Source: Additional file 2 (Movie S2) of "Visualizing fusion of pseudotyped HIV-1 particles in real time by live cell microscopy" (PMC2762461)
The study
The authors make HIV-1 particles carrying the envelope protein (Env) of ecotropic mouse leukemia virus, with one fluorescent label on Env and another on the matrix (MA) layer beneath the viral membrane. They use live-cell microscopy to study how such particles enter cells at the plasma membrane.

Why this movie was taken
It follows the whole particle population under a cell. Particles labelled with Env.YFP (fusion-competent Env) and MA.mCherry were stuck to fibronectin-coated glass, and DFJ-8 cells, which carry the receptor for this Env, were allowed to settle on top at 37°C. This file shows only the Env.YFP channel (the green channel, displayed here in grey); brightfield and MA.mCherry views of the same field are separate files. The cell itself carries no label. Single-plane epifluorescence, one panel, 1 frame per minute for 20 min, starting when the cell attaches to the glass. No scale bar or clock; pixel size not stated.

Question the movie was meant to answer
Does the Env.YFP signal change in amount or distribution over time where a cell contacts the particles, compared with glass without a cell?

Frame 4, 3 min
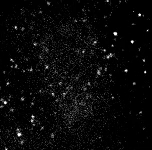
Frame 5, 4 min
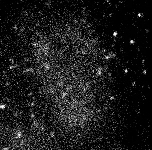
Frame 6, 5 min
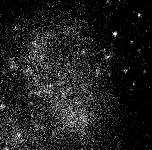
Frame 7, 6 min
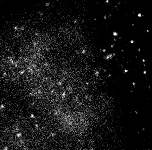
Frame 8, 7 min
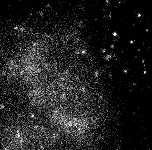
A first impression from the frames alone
Two neighbouring Env spots under the same cell have opposite fates. Seen: at 2 and 3 min these two spots sit side by side at similar brightness. From 4 min only the upper one remains, and it stays at its site to 20 min. The lower one is not seen again, even in the sharper 6 and 12 min frames. Inference: the neighbours share focus, illumination and roughly the same cell contact, so blur and bleaching explain the split poorly. The cause is more likely a property of the particle (mature or immature Env, vesicle or virion, tethering) or very local receptor access. The movie therefore contains a closer control than the distant glass particles. Detachment or uptake of the lower spot is not excluded.

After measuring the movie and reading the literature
Two neighbouring Env spots, one lost, ordinarily
Of two green virus-envelope spots side by side, one really does vanish from its place after 3 minutes while the other stays, but neither shows detectable inner-layer label, a moving cell edge crosses them at about that moment, and most bright spots under cells in this movie are lost anyway, so this single pair cannot show that the particles differ.

The cause of this split cannot be tested here: there is one pair, one frame a minute, one focal plane and no fusion-defective movie. What can be settled is whether the split is real and whether it is surprising.

It is real. Two Env spots 4 px apart are resolved in 4 of 4 frames from 0 to 3 min, with amplitudes 236 and 222 at 3 min. At 4 min they read 161 and 16, and the lower site stays at background in 16 of 16 later frames while the upper spot remains. Spots of that brightness added under the cell were recovered in 86 of 86 positions, so haze is not hiding it. Drift is 1 px or less.

It is not surprising. Of 10 bright Env spots under cells, 3 persist and 6 are lost; on glass 9 of 10 persist and none is lost. With weaker spots the counts are 5 of 22 and 11 of 15 persisting. A random under-cell pair would then split in about 0.25 to 0.36 of cases.

Nor is it a clean control. MA is at display black at both sites, so neither object can be called a virion; dim MA may be clipped. Brightfield shows a ruffling edge at the pair in frames 3 to 5, local SD at the lower site rising from 5 to 82 and back to 5. I read it as a second cell's edge; channel edges agree only to 0-10 px. One double-labelled particle 9 px away jumps 14 px.

Evidence against this reading: the upper spot survived the same ruffle, and both spots were intact in its first two frames. A spot near (36,125) could be the displaced one, but it had a weak precursor and no under-cell spot at frame 7 was wholly new (0 of 16). Persistence here is lower than the paper's ratio.

Other movies: S6 has a close pair that splits (0.01 against 0.65, 9 px); S5 has no neighbour within 10 px (nearest 24 px), so 1 of 2, both selected to show loss and both with MA.

The source paper already plots partial loss under cells (Fig 4E, green/red ratio about 0.48 at 20 min) and shows single particles losing Env (Fig 5). It does not discuss this pair or Env-only spots. PMC2490705 makes vesicles possible, by analogy.

Verdict: real, but an ordinary instance of a reported pattern (about 0.8). A particle difference is possible (0.17) and untested. Many double-labelled pairs at about 1 frame/s, with H8R, would decide.

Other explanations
A. What decides the split (sums to 1 with the best account):
- Intrinsic difference between the particles (maturation, R-peptide cleavage, vesicle or virion) or sub-micron receptor access, the reader's inference: 0.17. For: equal brightness, 4 px spacing, same ruffle. Against: 1 pair only; no detectable MA in 2 of 2 sites; expected split rate 0.25-0.36. The tests it needs (many pairs, faster frames, H8R) cannot be run here.
- Haze, bleaching, display scaling or one moving particle: 0.03. Against: injection 86/86, both resolved in 4 of 4 early frames, glass 9 of 10 bright spots persist.
B. Route by which the lower spot left, given it left:
- Fusion, 0.4. For: fusion-dependent loss and membrane haze in the paper. Missing: MA, so no colour separation.
- Displacement, 0.35. For: the 14 px jump of a neighbour (1 particle), ruffle at the site, spot near (36,125). Against: precursor at (33,124) in f4; upper spot spared.
- Uptake or leaving focus, 0.25. For: single plane. Against: no return in 16 of 16 frames.

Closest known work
Nearest: PMC2762461, the source (opened). Same: some Env spots under cells are lost while others stay; single particles lose Env. Different: populations and selected particles, no pairs, no Env-only spots. PMC4749635 (opened, passages): single HIV-1 particles on cells, about 0.2-0.4% release content at neutral pH, most do not; different Env and label, and the release was not Env-driven. PMC2490705 (opened, passages): vesicles co-purify with virions from hematopoietic cells; supports vesicles as a possible identity only by analogy, since these particles came from 293T cells. PMC3739801: search summary only. Left as new: only this one MA-undetected pair; no paper using close pairs as matched controls turned up in 7 searches (36 give the 6 that were relevant or all that were run).

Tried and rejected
Rejected by measurement: haze masking, drift, one moving particle. Inconclusive: lower spot moved to (36,125). MA status and fate under cells: 2 of 9 MA-undetected persist against 3 of 13 MA-positive; bright only, 1 of 5 against 2 of 5; too few to test. Pairs within 10 px: 4 under cells, of which 2 have one member persisting and one lost (one of these involves the particle that had jumped), the others are intermediate; 3 on glass, none split. Too few for a test, and the direction (splits only under cells) is what partial loss predicts. A wider 2 px match gives 4 of 10 persisting and 5 lost under cells, 10 of 10 on glass, but also scores displaced spots. The loose census of a check (frame-3 reference) scored the lower spot as surviving because its window caught the upper one, and was discarded. A search for new Env spots found 0 of 16 under-cell spots at f7 without any signal within 2 px at f4, which speaks against (36,125) being wholly new and so against displacement. A faint MA spot 2-3 px right of the upper spot at f8-f16 is offset and late. Within the earlier draft, "S5 repeats it" was wrong and is withdrawn.

